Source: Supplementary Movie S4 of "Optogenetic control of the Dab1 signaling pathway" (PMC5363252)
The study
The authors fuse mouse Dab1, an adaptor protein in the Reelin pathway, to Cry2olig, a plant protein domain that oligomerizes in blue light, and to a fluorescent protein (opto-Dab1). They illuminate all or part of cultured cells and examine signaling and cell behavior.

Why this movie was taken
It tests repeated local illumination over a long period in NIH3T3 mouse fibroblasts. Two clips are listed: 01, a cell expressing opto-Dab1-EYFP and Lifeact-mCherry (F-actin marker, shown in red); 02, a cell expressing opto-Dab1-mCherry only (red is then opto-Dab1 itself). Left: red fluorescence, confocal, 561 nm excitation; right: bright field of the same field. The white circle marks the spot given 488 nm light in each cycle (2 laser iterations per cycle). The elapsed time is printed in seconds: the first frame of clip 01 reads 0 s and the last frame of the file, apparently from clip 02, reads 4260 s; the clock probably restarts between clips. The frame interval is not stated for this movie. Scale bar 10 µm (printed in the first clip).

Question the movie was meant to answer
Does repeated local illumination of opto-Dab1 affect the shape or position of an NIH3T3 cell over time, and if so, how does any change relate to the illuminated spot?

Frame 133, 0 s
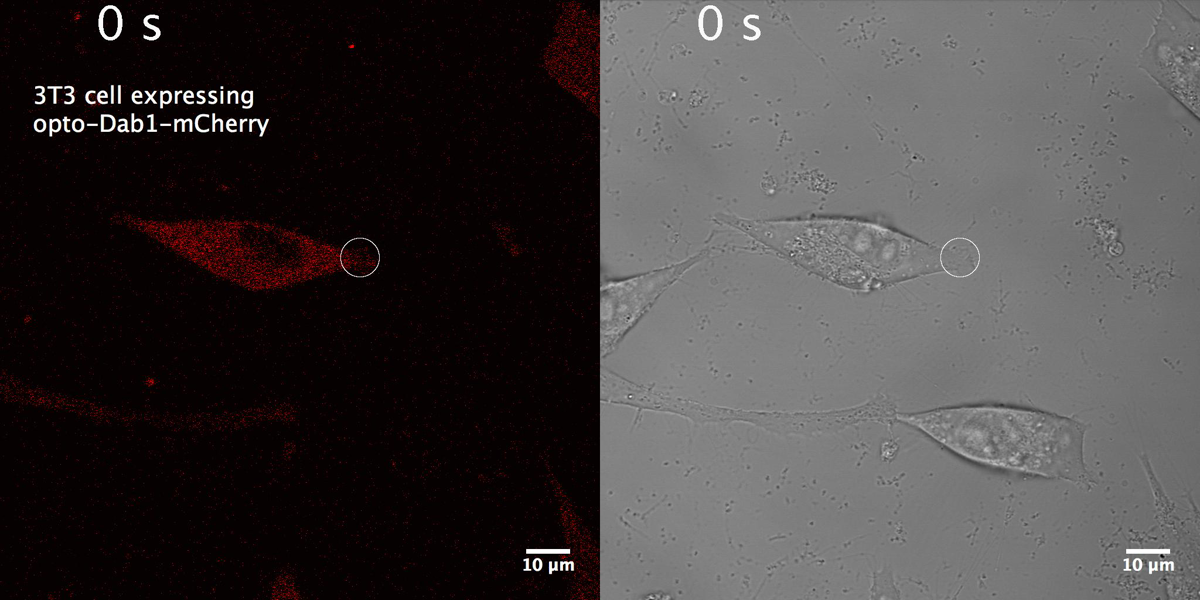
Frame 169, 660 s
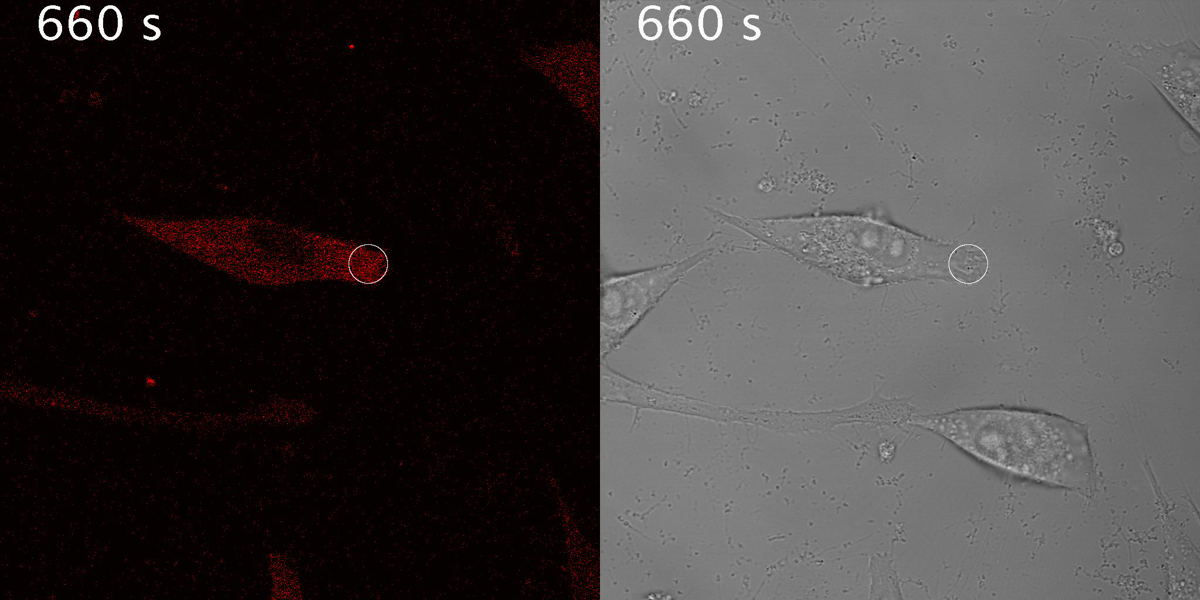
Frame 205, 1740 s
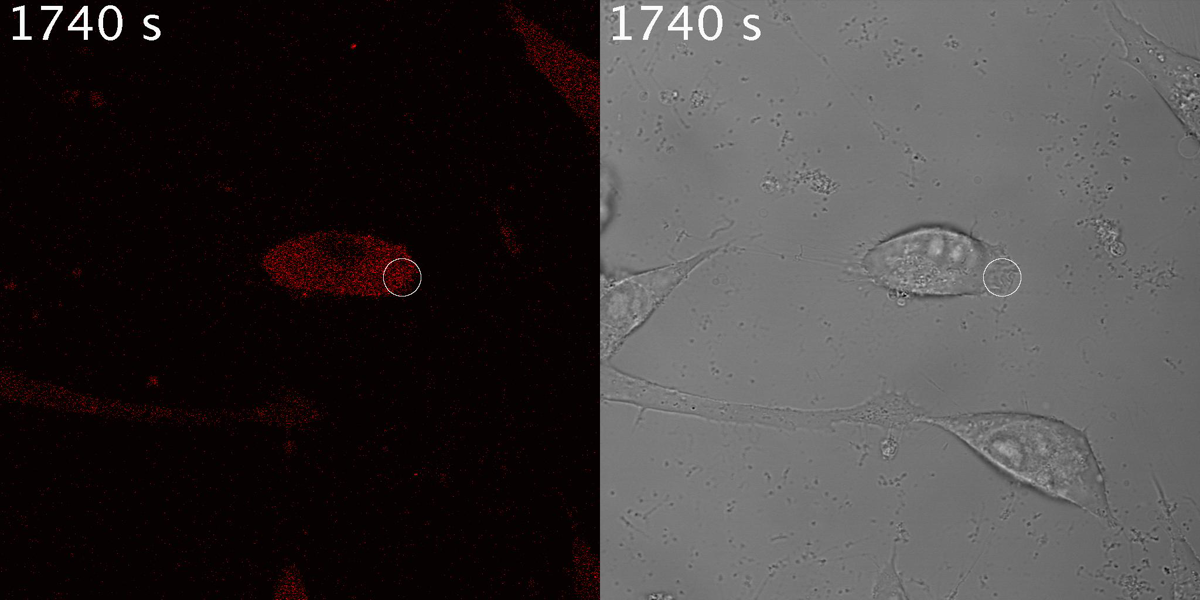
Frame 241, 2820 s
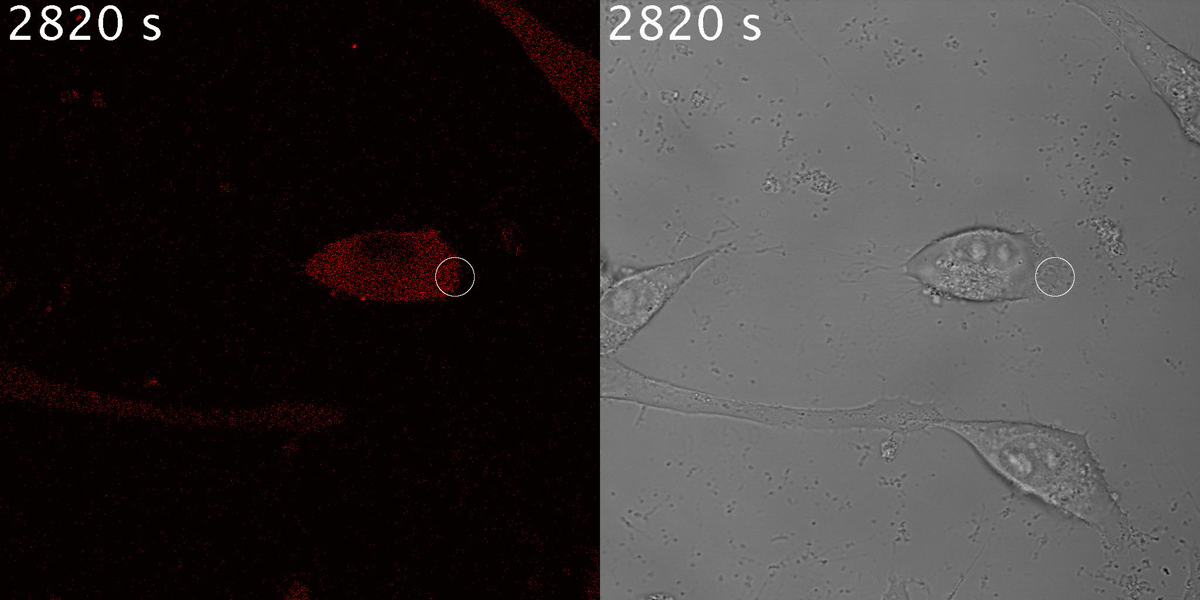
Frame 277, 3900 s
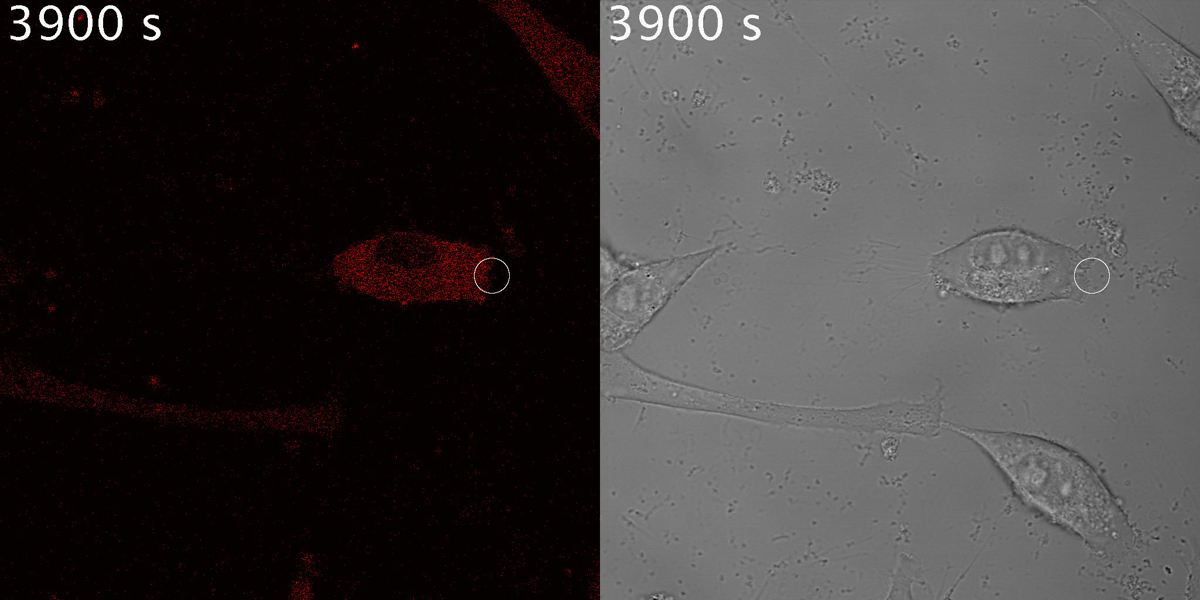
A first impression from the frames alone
Opto-Dab1 recruitment leaves a lasting footprint, then largely fails to form again at later spots. Opto-Dab1 clearly concentrates in the lit front up to about 1230 s. After the circle moves, the patch stays at the old site and fades over minutes, which fits known Cry2 dark reversal. The less explained part is what follows: with illumination continuing, the front remains nearly even and no comparable patch returns through 4260 s, although the cell keeps advancing. Possible causes are poor overlap of the spot with the cell, a lost membrane-bound partner, depletion or degradation of activated Dab1 (phosphorylated Dab1 is known to be degraded in neurons), bleaching, or a thicker cell hiding a thin membrane layer after recoil. If real, recruitment and continued migration have become uncoupled.

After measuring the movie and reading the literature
Lit-front protein patch fades, rebuilds only weakly
In the one fibroblast that can be measured, a light-clustered signalling protein piled up under the first spots of light, then faded within about ten minutes of the cell's tail letting go and the spot being moved, and was weaker at all seven later spot positions while the cell kept advancing; the cause is untested.

This rests on one fibroblast, and the tests that would assign a cause (volume dye, TIRF or z-stack, unlit or 5F fibroblast) are not in the paper's movies. The only other movie that can test repeat recruitment, S7, goes against a general failure.

Opto-Dab1 is a signalling adaptor that clusters in blue light and then binds the plasma membrane. In clip 02 an NIH3T3 cell is lit at its front every 30 s while opto-Dab1-mCherry is imaged. The first reader saw a bright patch form, outlast its spot, fade and not return.

The pixels largely support this. Before light the front was no brighter than the rest of the cell (0.97); by frames 176-188 the spot was 1.75 times brighter. The tail released at frames 187-190 and the spot was moved at 189. The patch survived the recoil itself (front/rear 1.72 in 189-194), then faded to the cell average by about frame 206. At all 7 later spot positions the mean ratio was lower (1.24-1.41), and the spot was about equal to the unlit front beside it. Yet the front stayed brighter than the rear, and late in the clip the summed front excess regained three quarters of its early value, mainly because the rear dimmed. Recruitment is therefore weaker and more diffuse, not shown to be absent.

Overlap of spot and cell explains part of the time course. In 2 of 2 later stretches with near-full overlap a fitted build-and-decay model predicts front/rear of about 1.65; the movie gives 1.33 and 1.24. The fit is rough, and both stretches differ in focus from the early phase. Loss of the whole protein pool is unlikely: mean intensity is steady and an unlit neighbour does not dim.

The likeliest reading is ordinary: dark reversal once the spot was moved, then weak recruitment in a rounder, wider cell at low light dose. A focus change alone moves patch contrast from 2.08 to 2.83 in S2. Widening by itself is too small, and thickness was not measured. A local refractory state remains possible; Fig. 1f, Fig. S2B and S7 show re-recruitment, but only after dark rests.

'Recruitment and migration uncoupled' is not shown. The front advanced from 404 to 503 px, but some enrichment persisted and no control says whether motion still needed light. The paper reports reversal and successful repeats, and says of this movie only that movement was prolonged. The weak re-formation was not found there or in a limited search.

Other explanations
(1) Poor overlap alone: about 0.1 as sufficient cause. FOR: early r=0.79 between overlap and enrichment; a recruitment/decay model fitted to frames 147-188 (tau ~310 s) matches 196-202 (1.52 predicted, 1.48 observed) and nearly 280-289 (1.49, 1.43). AGAINST: later r=-0.15; the model predicts 1.66 and 1.65 for 211-218 and 227-235, observed 1.33 and 1.24, and 1.52 vs 1.32 for 246-258. CAUTION: the fit has error 0.13, holds no decay phase, and with the slower tau of 866 s it fails at 196-202 too (1.78 vs 1.48).
(2) Local refractoriness (membrane lipid, partner or cortex changed): about 0.2. FOR: overlap, whole-pool loss and widening each fall short. AGAINST: n=1; Fig. 1f and Fig. S2B (COS7) and S7 re-recruit, although after dark rests, so fatigue under continuous dosing is not excluded.
(3) Loss of the whole protein pool: about 0.05. AGAINST: mean conserved, integrated signal partly recovers. Loss of only the activated minority is not excluded.
(4) 561 nm bleaching or display scaling: under 0.05. AGAINST: neighbour, background and saturation. Local 488 nm bleaching not separately tested.
(5) Focus differences: about 0.15. FOR: both near-full-overlap stretches differ in focus from frames 164-188 by one proxy each (debris texture in 211-218, nucleus/cytoplasm in 224-235). AGAINST: the differences are not the same and the patch is weak in both, and in dwells whose nuclear proxy matches the early one (0.69-0.71).
(6) Early patch is front thickening rather than recruitment: under 0.05 as whole cause; unexcluded in part without a volume marker. 5F movie S3 shows recruitment without shape change in a COS7 cell (0.87 -> 3.97).

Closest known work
Nearest: PMC5363252 (opened, source). Same construct; local recruitment, dark reversal and repeat activation are the same. Left as new: in one migrating fibroblast, weaker rebuilding under continued, moved light, without a dark rest.
PMC5309899 (opened, passages): CRY2/CIBN optoGEF-RhoA, recruitment <10 s and dissociation ~5 min, similar time scale to the fade; a two-component system in epithelial cells; no fading under continued light in the passages read.
PMC5648249 (opened, passages): Reelin triggers degradation of phosphorylated Dab1 in neurons, the basis of the degradation rival; no optogenetics, not spatial.
PMC5482817, PMC5601944 (abstract openings only): CRY2 clustering determinants. PMC4029798 (abstract opening only): local reversible light-driven Rac1 lamellipodia.

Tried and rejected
Overlap-only model: fails for both near-full-overlap stretches, fits others. Whole-pool loss and 561 nm bleaching: against conserved mean and stable neighbour. Front widening as sole cause: too small. Recoil as an immediate eraser of the patch: contradicted by front/rear 1.72 and higher excess in 189-194. Focus proxies as sole cause: no correlation after frame 203; texture box texB is invalid because the cell left it. Repeat of the failure elsewhere: none; the ratio does detect second recruitment in S7. Apparent double ring in gain-boosted frames is absent at lower gain. Automatic circle finding misread some frames (odd radii), so circle positions were fixed per dwell in a check.

